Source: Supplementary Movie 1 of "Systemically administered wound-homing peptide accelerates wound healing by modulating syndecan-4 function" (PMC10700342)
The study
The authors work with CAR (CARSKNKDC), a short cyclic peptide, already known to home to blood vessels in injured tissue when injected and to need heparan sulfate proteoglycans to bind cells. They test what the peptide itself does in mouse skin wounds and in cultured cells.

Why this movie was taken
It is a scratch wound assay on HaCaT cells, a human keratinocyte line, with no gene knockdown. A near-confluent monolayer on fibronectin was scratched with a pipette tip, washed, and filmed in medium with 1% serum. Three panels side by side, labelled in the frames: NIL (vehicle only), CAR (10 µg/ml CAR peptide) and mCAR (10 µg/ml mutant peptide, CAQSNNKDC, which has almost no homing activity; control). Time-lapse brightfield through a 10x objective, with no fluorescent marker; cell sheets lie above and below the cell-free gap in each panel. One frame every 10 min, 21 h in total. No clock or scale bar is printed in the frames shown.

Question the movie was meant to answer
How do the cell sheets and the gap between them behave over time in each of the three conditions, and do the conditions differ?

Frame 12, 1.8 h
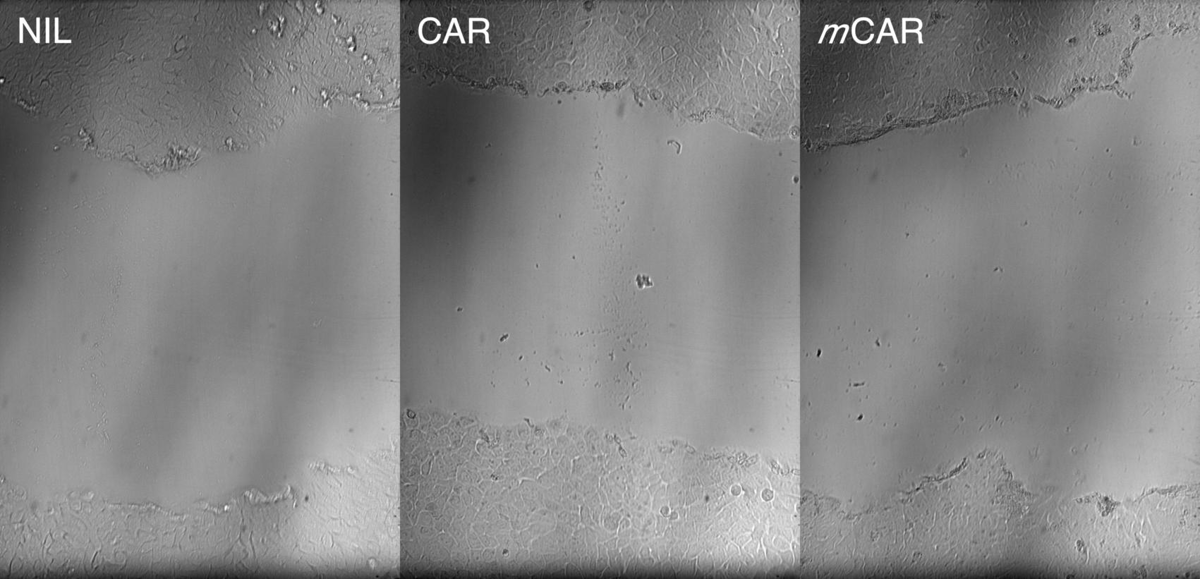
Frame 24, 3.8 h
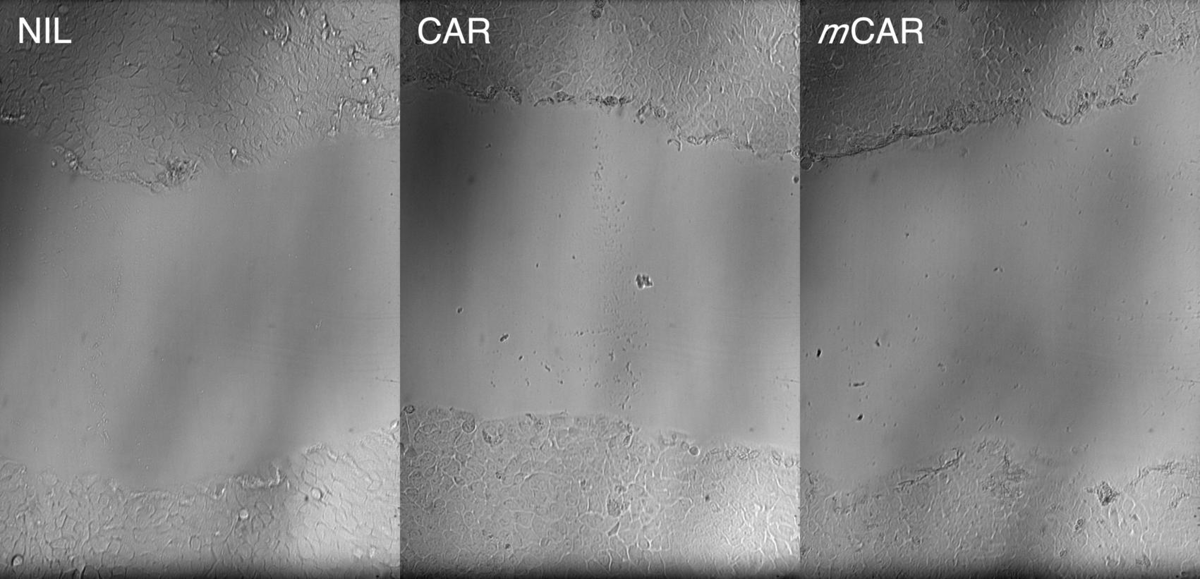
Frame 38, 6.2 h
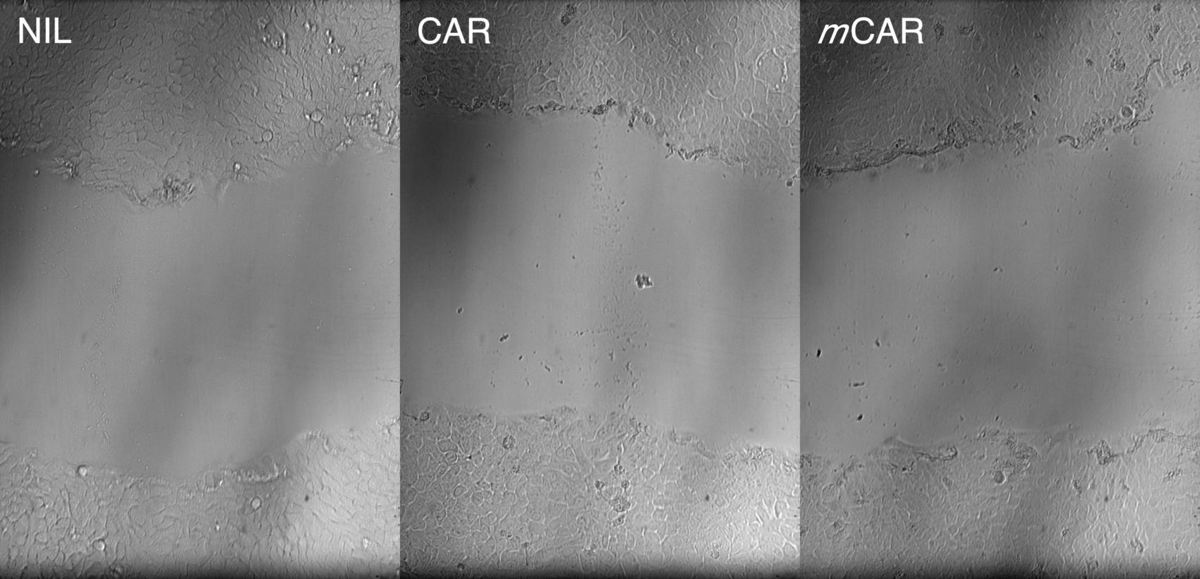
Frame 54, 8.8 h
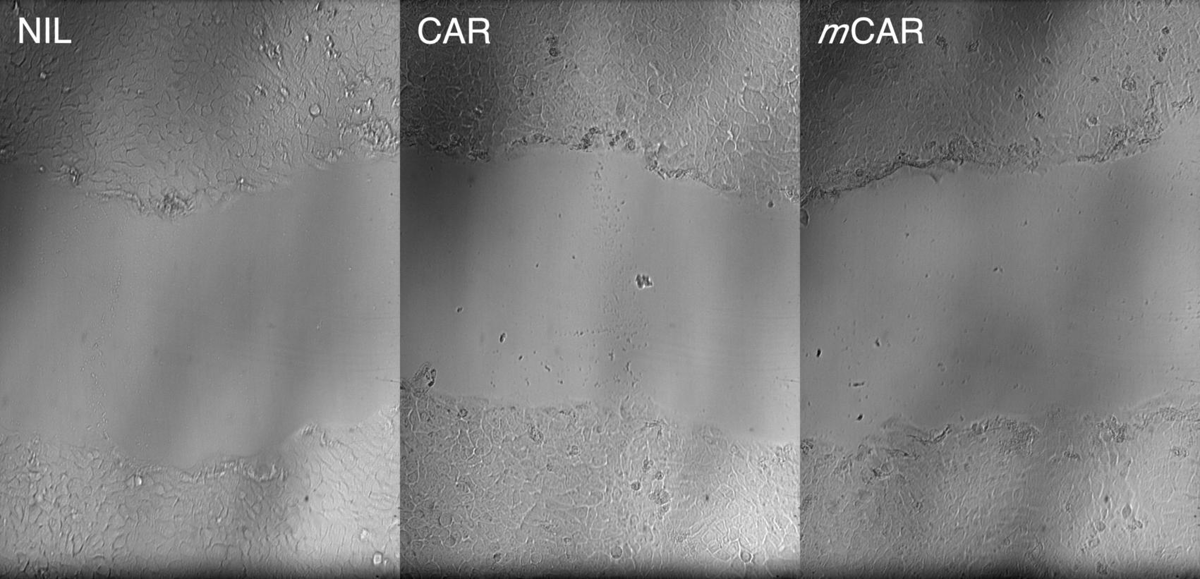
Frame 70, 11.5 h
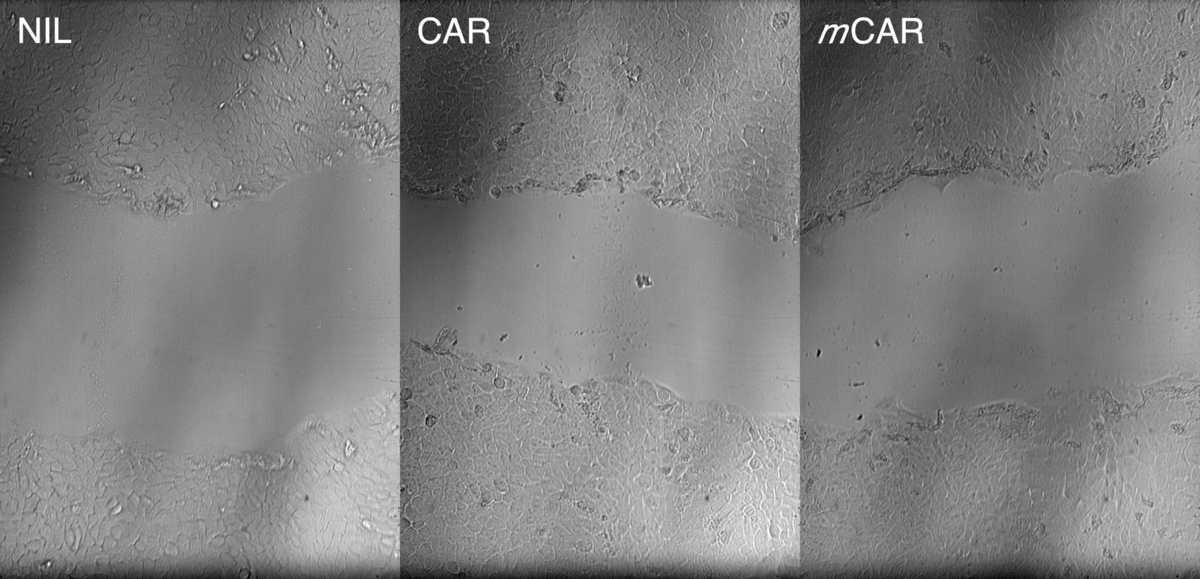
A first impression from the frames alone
Opposed tissue streams slide along the wound before turning into it, in CAR only. Clumps and cells in the two CAR sheets drift along the wound in opposite directions, locally several times faster than they move inward, while floor debris stays fixed. NIL and mCAR show no comparable flow. Confluent HaCaT sheets are known to stream without a wound, so the field may sit in a large swirl. Alternatively (inference), CAR first raises collective motility without orienting it, and free-edge polarity captures the flow later. The early slow closure would then be misdirected movement rather than inactivity.

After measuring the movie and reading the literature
CAR makes skin cells stream along wounds
In scratched keratinocyte sheets given the CAR peptide, 5 of 6 sheets (3 fields) flowed sideways along the wound for hours, while none of 30 control or knockdown sheets did; the direction differed between fields, and 4 of the 5 then turned in to close the gap.

What cannot be tested comes first: there is no unwounded CAR well, no view beyond one field, and one field per condition per movie. Mechanism and edge-independence are therefore inference.

Control keratinocyte sheets move straight into a scratch and then slow. In Movie S1 vehicle and mutant-peptide sheets advance at about 5-9 px/h from 4 to 7 h with little sideways motion. CAR sheets first advance too, then slide: the upper left, the lower right, margin included. Between 4 and 9 h cells in the lower sheet travel 51 px but only 8 px towards the wound. By 10-13 h both move inward at about 14 px/h. Debris is static and tracked clumps agree.

By one criterion, 5 of 6 unsuppressed CAR sheets (3 of 3 fields) stream along the wound, against 0 of 30 other sheets (15 fields), at any threshold from 4 to 7 px/h. The 30 include three CAR fields depleted of SDC4 or ARF6. Opposed streaming is seen in 1 of 3 fields: the sheets run the same way in S3, and only one streams early in S5. So edge-set polarity is unlikely, and a heading carried by the wider sheet is plausible.

Several measurements limit this. The right S5 sheet was fast and inward for hours and turned sideways only from about 11 h. The left S5 sheet moved inward first and, after streaming, slowed instead of turning in; turning into the wound is 4 of 5 streaming sheets. Slow control sheets often move in mixed directions, so direction alone does not separate the groups. At matched speed only seven non-CAR windows exist, six from one mCAR field; all are inward-directed.

The idea that early slow closure is misdirection is half right. It describes the later stall, best in lower S1. It does not explain the authors' 0-5 h suppression: S3 CAR sheets really are slow at 0-3 h, and S1 CAR sheets at 0-4 h are mainly inward.

The paper reports suppression, surge and SDC4/ARF6 dependence, but plots early and late windows and path straightness; no streaming wording was found. The kind is known: serum-released quiescent HaCaT sheets stream after 5-8 h at up to about 20 um/h. New are the trigger at constant low serum and the sideways phase at a wound. CAR on unwounded monolayers, imaged well-wide at 3-12 h, would decide whether the edge is needed.

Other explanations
1. Chance or display selection: ordinary HaCaT streaming that fell in the CAR panels (18%). For: one field per condition per movie; confluent HaCaT can stream without wounds. Against: 5/6 vs 0/30 sheets.
2. CAR only raises speed, and sideways motion scales with it (12%). Speed-matched windows (8-12 px/h): CAR tangential fraction 0.07-0.99 (25 windows), other 0.00-0.07 (7 windows, six of them from one mCAR field). Against: S1 lower's inward speed falls to about 1 while total speed rises. For: the matched control sample is tiny, and six of the 25 CAR windows (S5 right) are fast and inward (0.07-0.28).
3. CAR polarises cells along the edge, or the sheets form a coupled antiparallel shear (<5%). Against: parallel in S3, mixed in S5.
4. Drift, medium flow or wound tilt (<1%). Against: static debris, opposite motion in one field, S5 result kept after projection on an approximate 12-degree axis.

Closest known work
Nearest: PMC9371707 (opened, passages): quiescent HaCaT sheets re-exposed to serum show coherent displacement, activated 5-8 h after stimulation, fitted maximum 20 um/h. Same: cells, delay, approximate speed, coherence. Left as new: CAR/syndecan-4 ligand as trigger with serum held at 1%, in a scratched sheet, running along the edge.
PMC6131553 (opened, passages): mm-scale streams in confluent HaCaT without wound edges after serum, EGFR-dependent. Same class; different stimulus, no free edge.
PMC8460267 (opened, passages): alpha5beta1 ligand spacing sets HaCaT sheet speed (10-20 um/h) and lateral correlation length; no delayed tangential phase in the passages read.
PMC5399375 (abstract only): Arf6 in HGF-driven skin wound healing; no streaming in the abstract.
PMC7075903 (abstract only): theory of swirl-like correlations in confluent sheets.
PMC3605578 (abstract only): syndecan-4 controls Arf6 and integrin recycling.
The RAB5A paper that I remember was not returned; lead only.

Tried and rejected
Rejected: drift or medium flow; matching failure; opposed streams as a general feature (S3 parallel, S5 mixed); early 0-4 h slowness as misdirection; flow only behind the margin; a universal order of slow, stream, close (S5 left moved inward first and did not turn back in); tangential fraction alone as a criterion, because slow control sheets also exceed 0.5. The first velocimetry run ended after its validation line and was replaced. The first S3 flow map lost many CAR vectors, so frame-pair medians were used.

